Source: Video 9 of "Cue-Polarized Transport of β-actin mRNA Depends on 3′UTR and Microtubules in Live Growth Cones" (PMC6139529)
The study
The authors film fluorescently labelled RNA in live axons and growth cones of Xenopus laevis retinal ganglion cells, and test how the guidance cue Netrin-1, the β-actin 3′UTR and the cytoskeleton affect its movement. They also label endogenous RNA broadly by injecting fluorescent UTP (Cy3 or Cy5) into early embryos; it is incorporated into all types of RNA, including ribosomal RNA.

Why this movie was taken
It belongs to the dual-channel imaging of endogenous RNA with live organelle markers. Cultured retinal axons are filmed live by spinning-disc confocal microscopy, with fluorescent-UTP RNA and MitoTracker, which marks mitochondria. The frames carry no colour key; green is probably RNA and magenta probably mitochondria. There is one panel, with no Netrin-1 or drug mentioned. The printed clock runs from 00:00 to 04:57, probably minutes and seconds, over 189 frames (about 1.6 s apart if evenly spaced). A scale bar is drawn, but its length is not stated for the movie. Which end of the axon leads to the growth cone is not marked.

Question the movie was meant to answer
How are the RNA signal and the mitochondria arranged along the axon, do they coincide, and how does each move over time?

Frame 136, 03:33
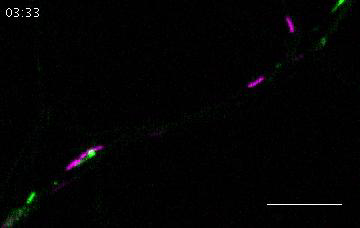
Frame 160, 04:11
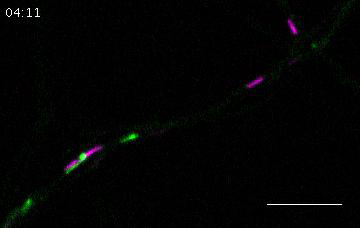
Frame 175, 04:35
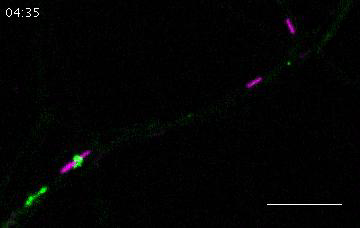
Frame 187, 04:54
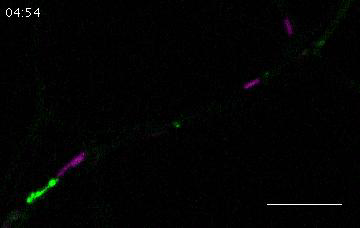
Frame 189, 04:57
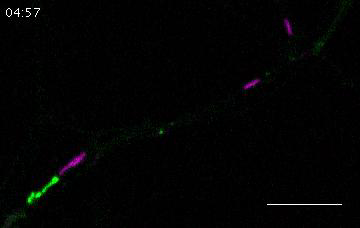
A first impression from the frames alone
Departing RNA body appears to pull the mitochondria along, and they recoil when it lets go. Seen: the third RNA body stretches toward the RNA-rich end. By about 04:42 the joined mitochondria shift the same way by about a third of their length. They spring back roughly halfway as the body clears them by 04:48, while distant mitochondria and the RNA waiting ahead hardly move. Inference: a partial return after separation looks like stored elastic load, which would mean a mechanical RNA-carrier to mitochondrion link plus a mitochondrial anchor that stretches. Simple co-transport would not predict recoil. This is one event, and a brief shared motor pull followed by reversal could look the same.

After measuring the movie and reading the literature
Mitochondria jerk out and back as RNA leaves
Once in one filmed nerve fibre, a joined pair of mitochondria shifted by about a third of its length alongside an RNA-filled body, then jumped partly back in the same 1.6-second interval in which that body began sliding off; whether a stretched link snapped or the mitochondria simply reversed was not tested.

The movement is real, but it is one event. Between frames 174 and 179 the joined mitochondria near the RNA-rich end moved toward that end: their far edge travelled 13 px, a third of their 40 px length. In the next frame it jumped back 3.2 px, then crept to a total return of about 4.5 px. A distant mitochondrion drifted 1-2 px over the event without a jump, and in 0 of 188 steps moved 3 px. The jump appears at every threshold tested, at an edge free of RNA signal. Single jerks of that size are not unique: mitochondrion B made one, out and back, at frames 83-85. The 12 px excursion with lasting partial return is what stands out.

The timing is the interesting part. The RNA bulb stayed 14-18.5 px from the far edge during the outward move, stalled at frame 179, and began to slip in the interval in which the mitochondria jumped back. Release of a loaded link would look like this. Yet the body still overlapped the mitochondria then and cleared them only at 182-183, so recoil 'as the body clears' needs correcting.

Who pulls whom is untested. For the mitochondria: their tip stays ahead of the RNA tip during 176-179, and the long one began both of its larger moves before the incoming body touched it, although in the second another body was already on it. For the RNA: its front extended 13.5 px at the onset, against 7 px for the mitochondria, though its bulb moved only 3.5 px. Immediate return followed 1 of 3 departures across mitochondria toward this end; a later jump at frame 122 is equivocal. In Movie 10 a mitochondrial tip extends ahead of its RNA and withdraws with the RNA still beside it, so out-and-back does not require release. The thick bright part also switches ends during the event, suggesting two overlapping mitochondria slide or change shape.

My reading is brief coupling with a mitochondrial run and reversal (about 40%); tether recoil and internal sliding each about 25%, artefact 5%, other 5%. Frames 1.6 s apart cannot order slip and return, and no marker or perturbation of a link exists here.

The paper describes worms pausing and 'brushing back-and-forth' on mitochondria in this movie; the text and figures examined do not report mitochondrial displacement. Docking of RNA-bearing endosomes on mitochondria (PMC6333918) and recoil of tethered axonal endosomes (PMC4674899) are known. What is left as new is one mitochondrial recoil-like return, not found in the searches made.

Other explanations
1. RNA carrier pulls and an elastic anchor recoils on release (first reader): about 25%. For: coupled offset; RNA front extends 13.5 px at the onset; RNA stalls at maximum extension (86.5 -> 86.0); most of the return is in one frame, then creep; RNA then moves about 6 px/frame. Against: mitochondrial tip leads in 176-179; immediate return in only 1 of 3 departures toward the RNA-rich end (none for body 2 at 117-119 or body 4 at 167-169; body 2 was already off the mitochondria when it left at 131-133). Equivocal: the far edge jumps +3.5 px at 121->122, after body 2 had cleared, but the near edge does not. The return precedes loss of overlap, which meets the first reader's refutation test if separation means that; it does not if separation means start of slip.

2. Two overlapping mitochondria sliding past each other or changing shape: about 25%. For: the thick bright part is at the lower end at 174 and the upper end by 182; the pair had shortened from 56 to about 37 px in 157-163. Against: both outer ends jump the same way at 180. Can coexist with either.

3. Drift, focus, bleed-through or compression artefact: about 5%. The distant mitochondrion does not jump; the far edge is RNA-free. Mitochondrial flux falls about 25% over 174-184 and the distant one about 20%.

Remaining 5%: chance coincidence or other causes, such as local axon shape change.

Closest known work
Nearest opened: PMC6333918 (Cioni 2019, same laboratory; passages). RNA-bearing Rab7a late endosomes in Xenopus retinal axons pause on and contact mitochondria, some contacts over 2 min. Same: system, labelling, docking. Differs: no displacement or recoil of mitochondria in the passages read.

PMC4674899 (Chowdary 2015; opened, passages): laser-tethered axonal endosomes stall and recoil when dyneins detach. Same: stall-then-recoil in axons. Differs: endosome, light-induced tether, no mitochondrion or RNA.

PMC11318672 (REEP5-MFN1/2; opened, passages): mitochondria hitchhike on moving ER tubules. Same: mitochondrion moved through an organelle tether. Differs: ER carrier, cultured cell lines, no recoil found in the passages read.

Abstract only: PMC6890474, PMC10477965: RNA-organelle coupling.

Left as new: one mitochondrial out-and-back timed to the slip of an RNA body.

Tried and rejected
Whole-axon drift or stage jerk (distant mitochondria do not jump). Duplicate frames. Bleed-through as the cause of edge motion (far edge is RNA-free; same step at four thresholds). Recoil as a general feature of departures (1 of 3). First axis fit missed the axon, redrawn. The 33 px step at 126-128 is the tracker catching a passing RNA body, and several other steps of that first edge tracker are likewise RNA contact, so they were not used. Movie 10 searched for the same event: only an out-and-back without departure.

